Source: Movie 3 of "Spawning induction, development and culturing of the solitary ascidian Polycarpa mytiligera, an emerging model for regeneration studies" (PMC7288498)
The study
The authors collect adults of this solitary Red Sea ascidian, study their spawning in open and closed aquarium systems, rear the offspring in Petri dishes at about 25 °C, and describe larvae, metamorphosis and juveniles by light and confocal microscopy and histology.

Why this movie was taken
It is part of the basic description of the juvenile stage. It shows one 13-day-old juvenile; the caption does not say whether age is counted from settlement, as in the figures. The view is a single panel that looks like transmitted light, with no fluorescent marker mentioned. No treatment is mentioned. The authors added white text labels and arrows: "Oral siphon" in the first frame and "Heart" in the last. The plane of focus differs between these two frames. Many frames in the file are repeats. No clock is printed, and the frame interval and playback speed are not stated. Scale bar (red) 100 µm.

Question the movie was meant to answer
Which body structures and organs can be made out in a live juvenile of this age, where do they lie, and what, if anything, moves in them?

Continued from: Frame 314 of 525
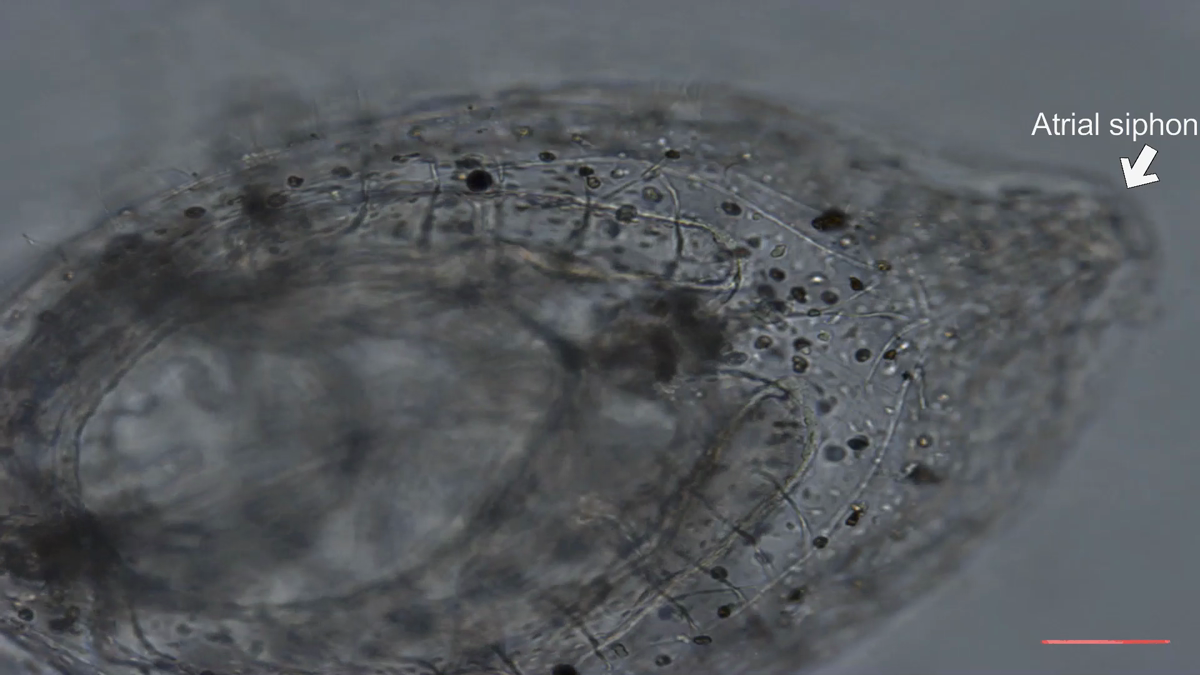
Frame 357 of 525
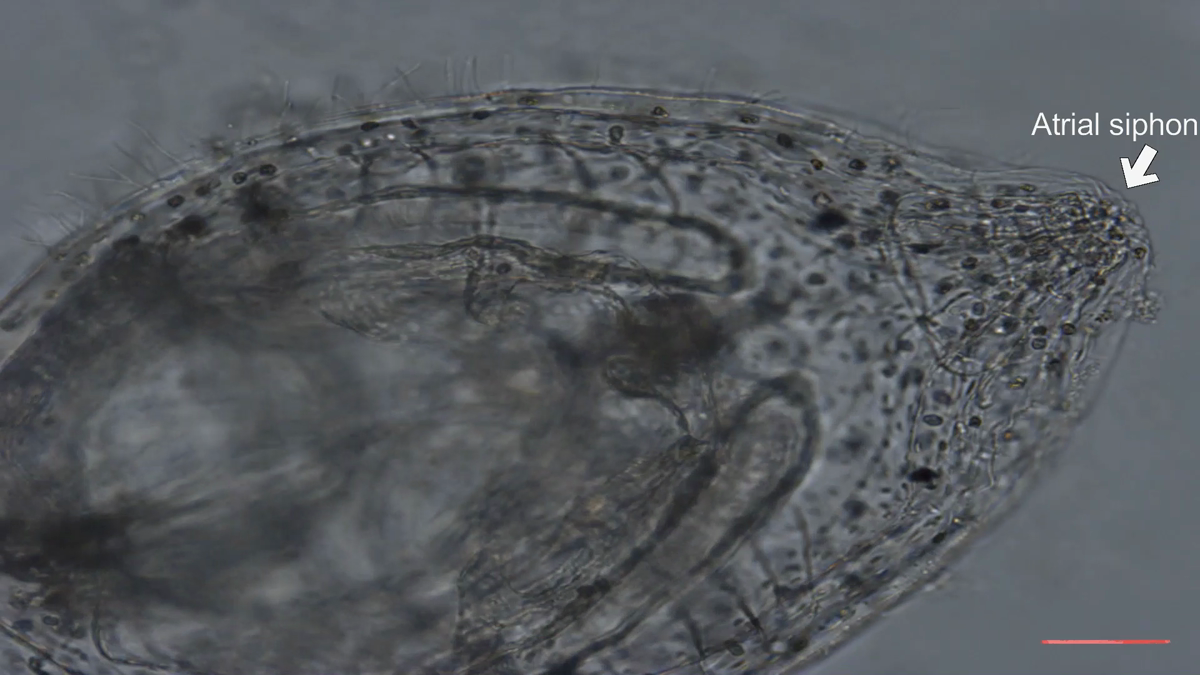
The juvenile's atrial siphon now shows its working wall: a cone of fine strands that converge on the tip as focus descends. They continue in the direction of the strands slanting from the dorsal wall, which strengthens the reading of longitudinal siphon muscle, used in ascidians to shorten the outlet. The siphon keeps its profile throughout, so neither shortening nor expulsion of water is evident. Yellowish-brown cells crowd the same wall, and the larger dark cells nearby blur or sharpen in place, without streaming.

Beneath the oral siphon, something does move. From about 317 to 334 a shadow passes through the pale area under the blurred tentacles and on toward the body, leaving the area as bright as before. This is the same path and direction as the fainter shadows seen earlier, and focus alone would not produce a travelling, passing change. A peristaltic heart below is the likeliest source.

The two loops flanking the neural complex gain thick, continuous borders, roughly 10–15 µm wide. Stigmata lined by ciliated cells remain plausible, as do atrial-chamber margins. On the pharynx side of the complex, a rounded, stalk-like structure sharpens. It could be the neural gland's ciliated funnel, or a fold of pharynx wall.

Fine hairs sharpen along the outer surface, probably tunic projections, though attached filamentous microbes are possible.

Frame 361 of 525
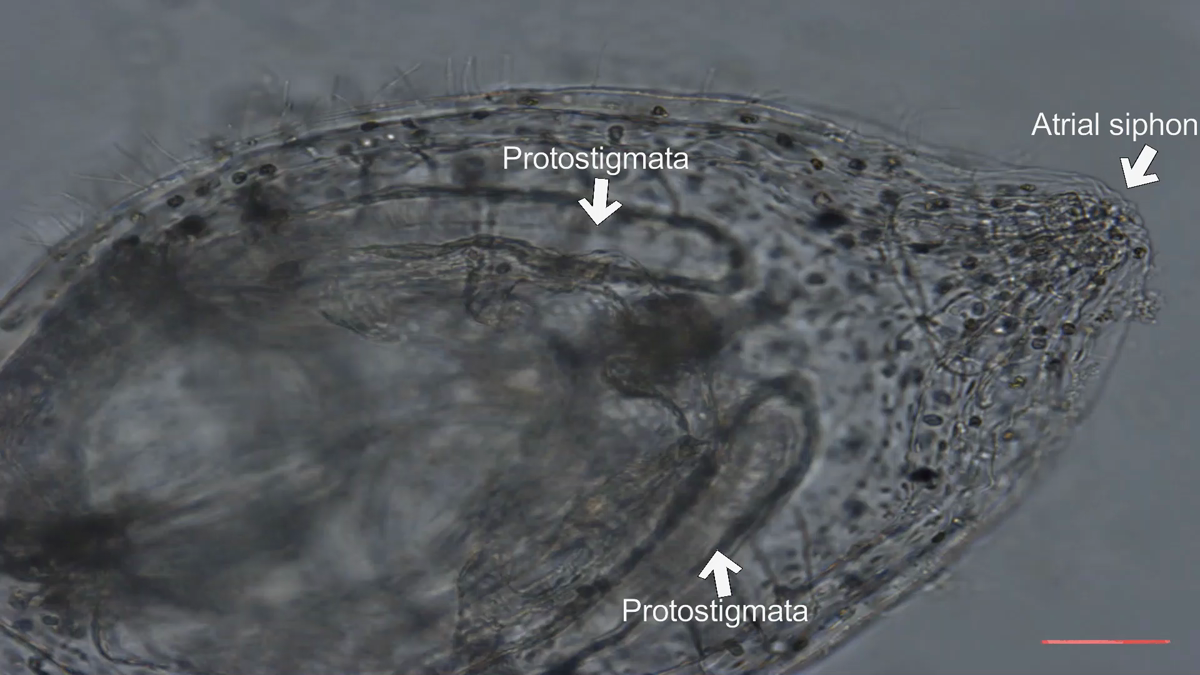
The juvenile's two loops flanking the neural complex are gill slits: the authors label them protostigmata, which settles my stigmata-or-atrial-margin question in favour of slits. In ascidians, protostigmata are the first, undivided perforations between pharynx and atrial chamber, and in stolidobranchs, the group that includes styelids, each is typically later partitioned into a row of smaller stigmata. Here the clearer slit runs for at least 300 µm with a continuous border and no obvious row of separate openings, so its subdivision has probably not begun. The strand crossing it could be overlying muscle, though a tissue bridge can't be excluded.

The thick border probably contains the ciliated cells that drive the feeding current from oral to atrial siphon, but no beat or particle flow is visible, and these few frames can't show whether the animal is pumping. Both slits, the stalk-like structure beside the neural complex and the atrial siphon hold shape and position. A dark patch is forming in the pale area beneath the oral siphon, at the end away from the body, where the earlier travelling shadow also began, so another internal pulse seems to be starting.

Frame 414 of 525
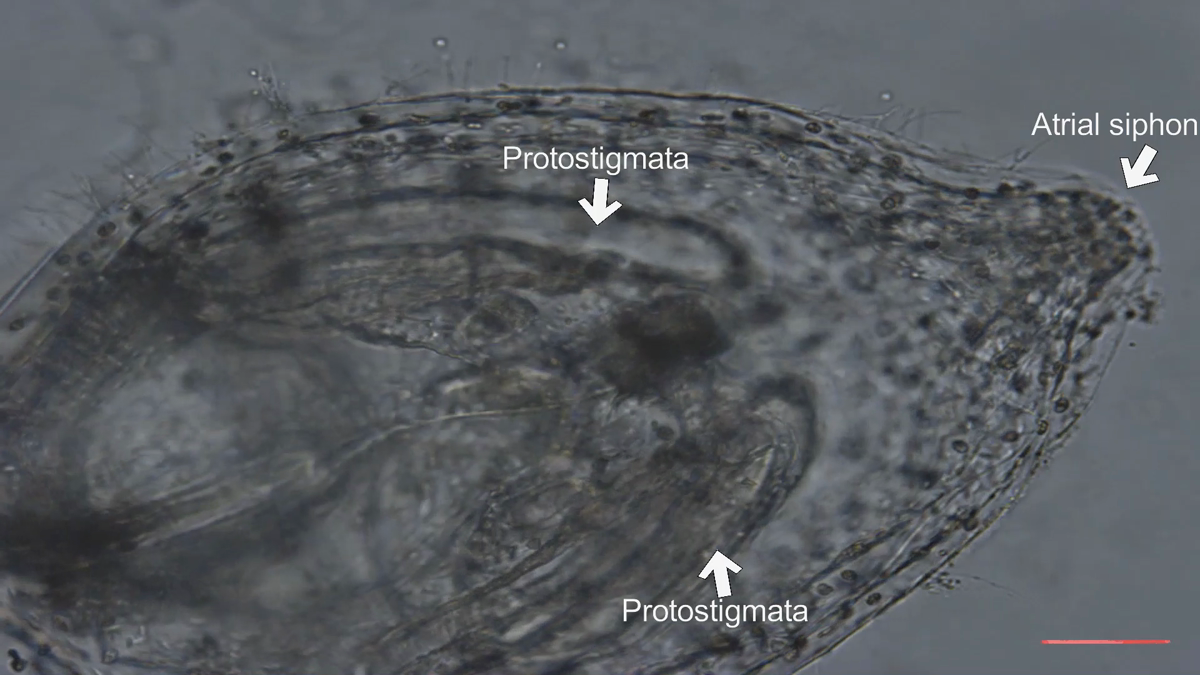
The juvenile has an internal pulse that can now be followed. In the pale area deep to the oral siphon, a dark disturbance travels toward the body and is gone by about 381. After a pause a second one starts at the same end at about 403, sharper now that focus is deeper, and looks like a dark crease in fine granular tissue. It is about halfway along at the end of the interval. Only this strip changes in sequence; slits, wall cells and siphons stay put, so focus is a poor explanation. A constriction running along a tubular heart fits best, although single blood cells can't be traced.

Focus meanwhile descends beneath the slits and neural complex. Both protostigmata keep their rounded ends while a striated inner edge sharpens in the one whose end lies farther from the oral siphon. These striations could be rows of ciliated border cells or folded epithelium, and no ciliary beat can be followed.

Between the slits, a thin strand emerges, running from the oral side toward the neural complex. It may be an edge of the endostyle, the mucus-producing groove on the ventral pharynx floor, or a pharyngeal fold or vessel. A rounded granular body also appears between the inner border of the other slit and the midline, its identity unclear.

At the flanks, the outer tunic boundary and body wall separate in profile. The atrial siphon's outline does not shorten, so no contraction is seen.

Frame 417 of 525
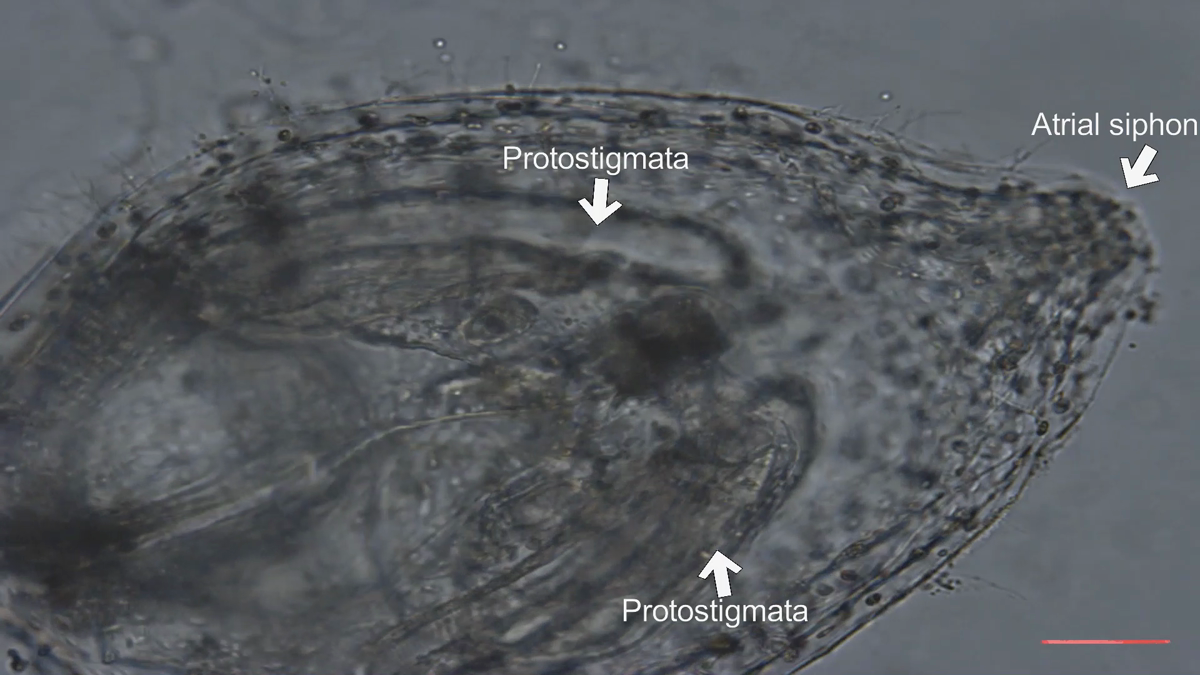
The juvenile's internal pulse moves on a step over these three frames: the crease in the pale area beneath the oral siphon lies about 20 µm farther toward the body, while the tissue around it is unchanged. Such progress along a fixed path suits a constriction travelling along the heart tube, with the tube itself still not outlined.

The pharynx shows no squeezing. Both protostigmata keep their width and rounded ends, and the atrial siphon keeps its profile. So short an interval can't show whether cilia are beating.

The granular body between one slit's inner border and the midline is oval, about 55 by 40 µm, with a distinct rim around a darker core. That could be a tube seen nearly end-on, or a small additional gill perforation, but no cilia or contents are seen moving. Its rim neither narrows nor widens, and it lies well away from the travelling crease, so it is probably not the heart. The thin strand toward the neural complex also keeps its course, leaving endostyle edge, fold and vessel unresolved.

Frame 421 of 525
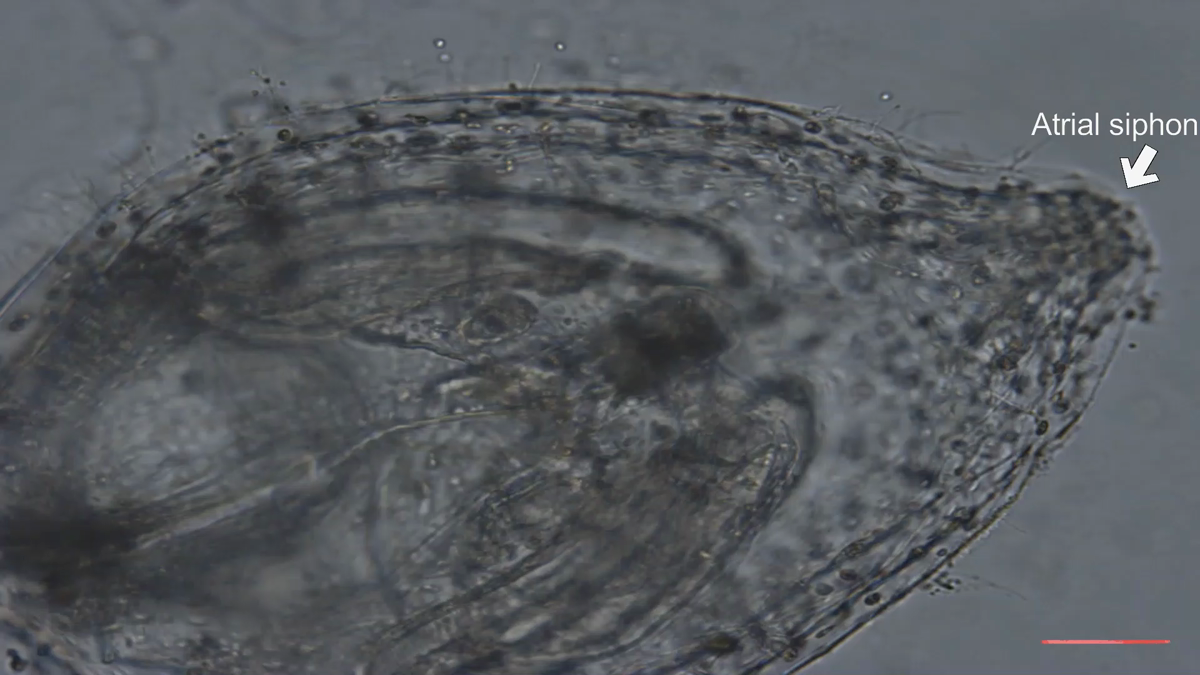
The juvenile's pulse continues: the disturbance beneath the oral siphon advances again, by roughly 30 µm, toward the body and away from where it began. Only one new picture falls in this interval, so it adds a step to the sequence and no rate. Neither a pumping stroke of the pharynx nor a squirt accompanies it. Both protostigmata keep their width and rounded ends, the atrial siphon keeps its profile, and the rimmed oval body beside the midline neither narrows nor shifts.

With the slit labels gone, the clearer protostigma can be followed along its length. It has a lumen roughly 30 µm wide and no tissue bridge where the arrow had covered it, which supports the earlier view that it is not yet divided into smaller stigmata. A fine strand links the dark neural complex to the rounded end of the other slit. It could be a nerve, since in other ascidians ganglionic nerves control ciliary arrest in the gill slits, but a muscle fibre or an overlying strand at another depth is equally possible. The rounded cells between the slits and atrial siphon stay in place, so they are not part of a visible stream.

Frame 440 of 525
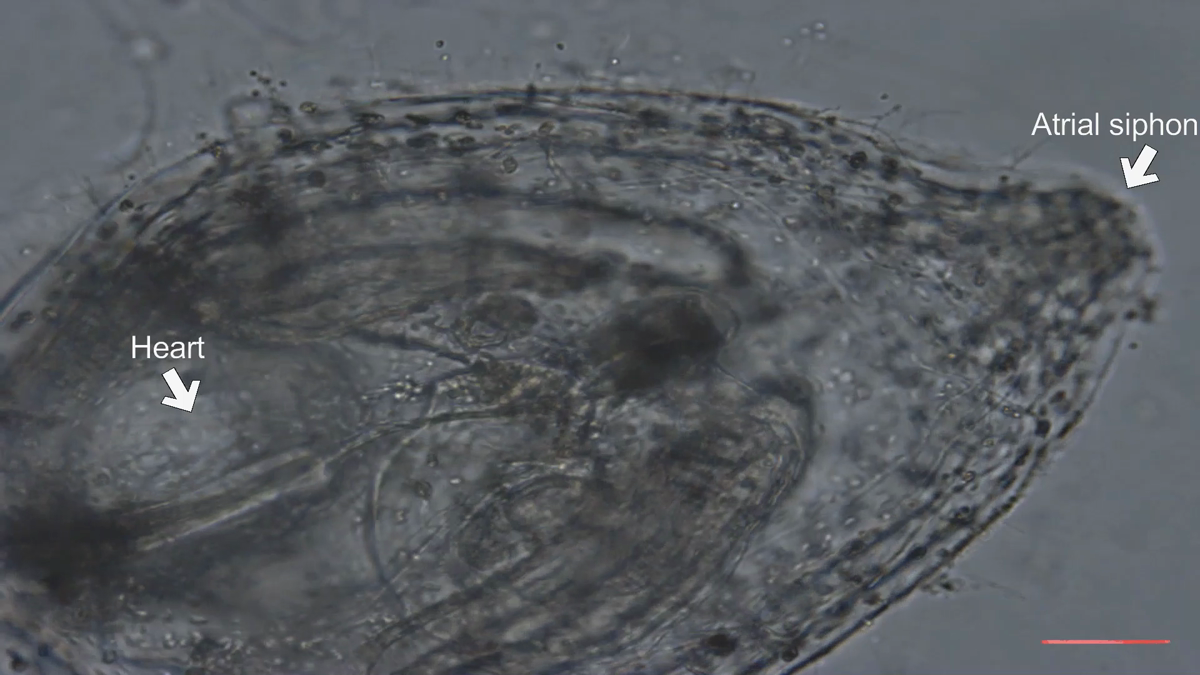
The juvenile's heart can now be placed, and it is beating: the authors' label points into a pale, granular area roughly 100 µm wide beside the inner end of the clearer protostigma, exactly where the travelling disturbance has been running. One pulse fades out at the end nearest the atrial siphon by about 433, and at about 438 the next begins at the opposite end, below the oral siphon. In Ciona the heart is a single tube of thin muscle inside a pericardial sac, and its peristaltic contractions are rhythmic and directional (PMC5023151). The movement here fits that, although the wall isn't outlined. Much of the pale patch is probably the blurred siphon opening overhead, so its round edge is not the heart's own border. The rimmed oval body beside the midline is not the labelled heart.

The thin strand toward the neural complex proves to be two parts: a double-edged rod about 25 µm wide, blunt at one end, and a fine fibre continuing from it. The rod could be endostyle or vessel. Small refractile granules, possibly blood cells, sharpen beside the fibre without visible streaming, and the neural complex gains a smooth, rounded border.

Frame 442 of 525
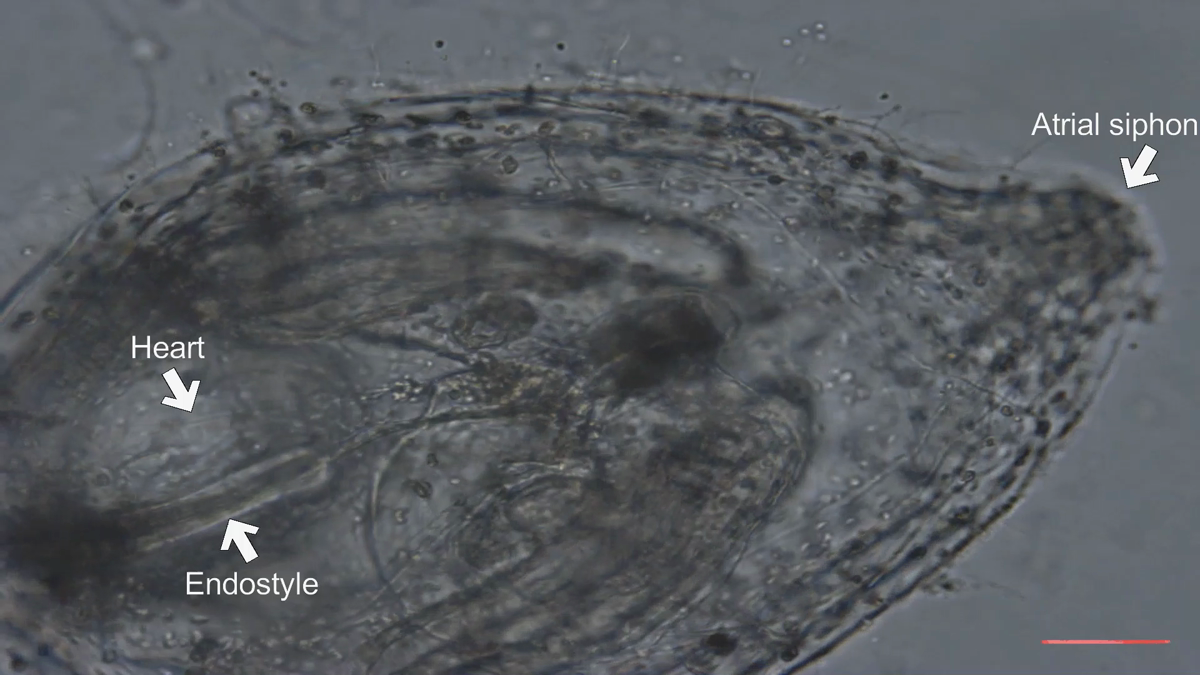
The juvenile's mucus-making organ is now identified: the authors label the double-edged rod as the endostyle, which settles my endostyle-or-vessel question. Its two refractile edges probably mark the lips or walls of the groove, with a paler channel between them, and about 160 µm of it is in view. In ascidians generally, the endostyle's gland and cilia make and spread the mucus net that traps food on the pharynx, but no mucus or ciliary movement is seen here. The fine fibre leaving its blunt end could be the retropharyngeal band, which leads toward the oesophagus, although a vessel or fold remains possible.

The labelled heart lies right beside the endostyle, an expected position because the ascidian heart usually connects with a vessel running beneath it. The new pulse that began at its oral-siphon end strengthens in this one step, as the granular texture there rearranges into a brighter, folded line. Faint parallel lines also appear farther along, perhaps heart-wall muscle, though a slight focus change could show those. The granules beside the fibre sharpen in place, without streaming.

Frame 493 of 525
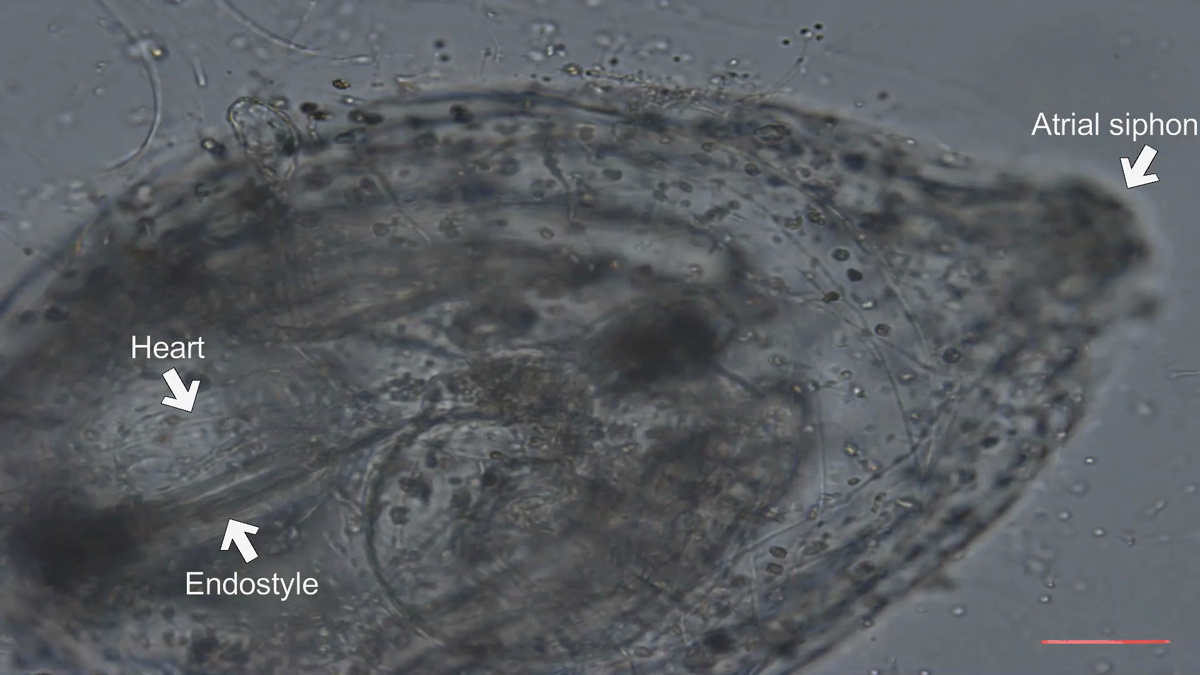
The juvenile's heart beats visibly through this interval. A narrow band of folds and small rounded profiles, probably the squeezed wall with blood cells at its front, runs from the end near the oral siphon to the end beside the endostyle's blunt tip, covering about 110 µm between 442 and 467. A second band starts at about 471–480, and by 493 its cluster of rounded profiles stands at the edge of the pale patch. Both travel in the same direction, with no reversal, and nothing else in the body changes in sequence with them. Passages recur about every 35–40 frames, but without a clock that gives no beat rate. Ascidian hearts can reverse; these beats do not.

Focus meanwhile descends past the endostyle. Its blunt end fades first; finer lines then replace its edges and run on into the fibre beyond it, perhaps a vessel beneath the endostyle, though the retropharyngeal band or a fold remains possible.

The bright granules beside the fibre resolve in place into a cluster of rounded cells. Other dark cells, about 10 µm wide, sharpen inside a curved-walled compartment next to the endostyle's end; a body space or a gut loop would fit. None of these stream, so flow outside the heart is still not shown. The atrial siphon neither shortens nor changes profile.

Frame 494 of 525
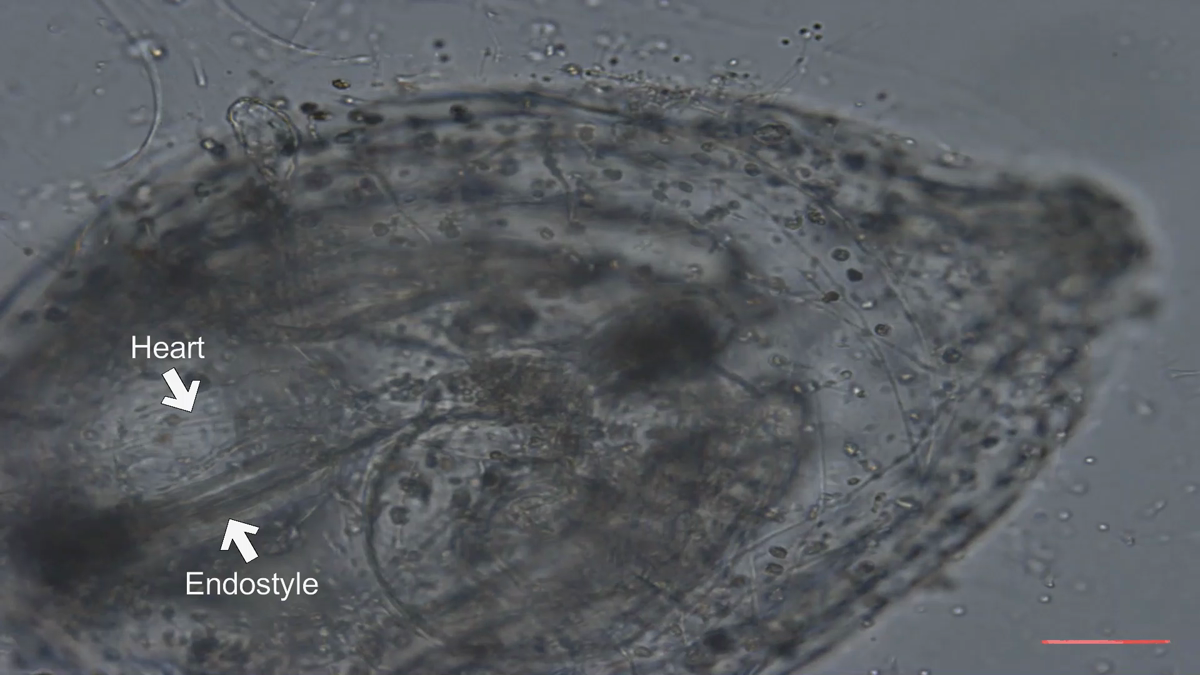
The juvenile's heart takes a single step of its beat here. The cluster of folds and rounded profiles that stood beside the pale patch in the previous frame has moved off toward the endostyle's blunt end, and the tissue it leaves looks smooth again, with faint parallel lines that could be muscle of the relaxed heart wall. The endostyle, the cell-filled compartment and the wall cells keep their positions and sharpness, so a focus change doesn't explain it. This is the passage expected behind a travelling constriction, in the same direction as the beats before it. The pale patch's curved edge reappears unchanged once the cluster has gone. It matches the outline of the out-of-focus siphon opening overhead and is probably not heart wall.

The rounded profiles may be blood cells pushed ahead of the squeeze, but they can't be followed individually beyond the patch. The atrial siphon keeps its profile and wall fibres, so no squirt accompanies the beat.

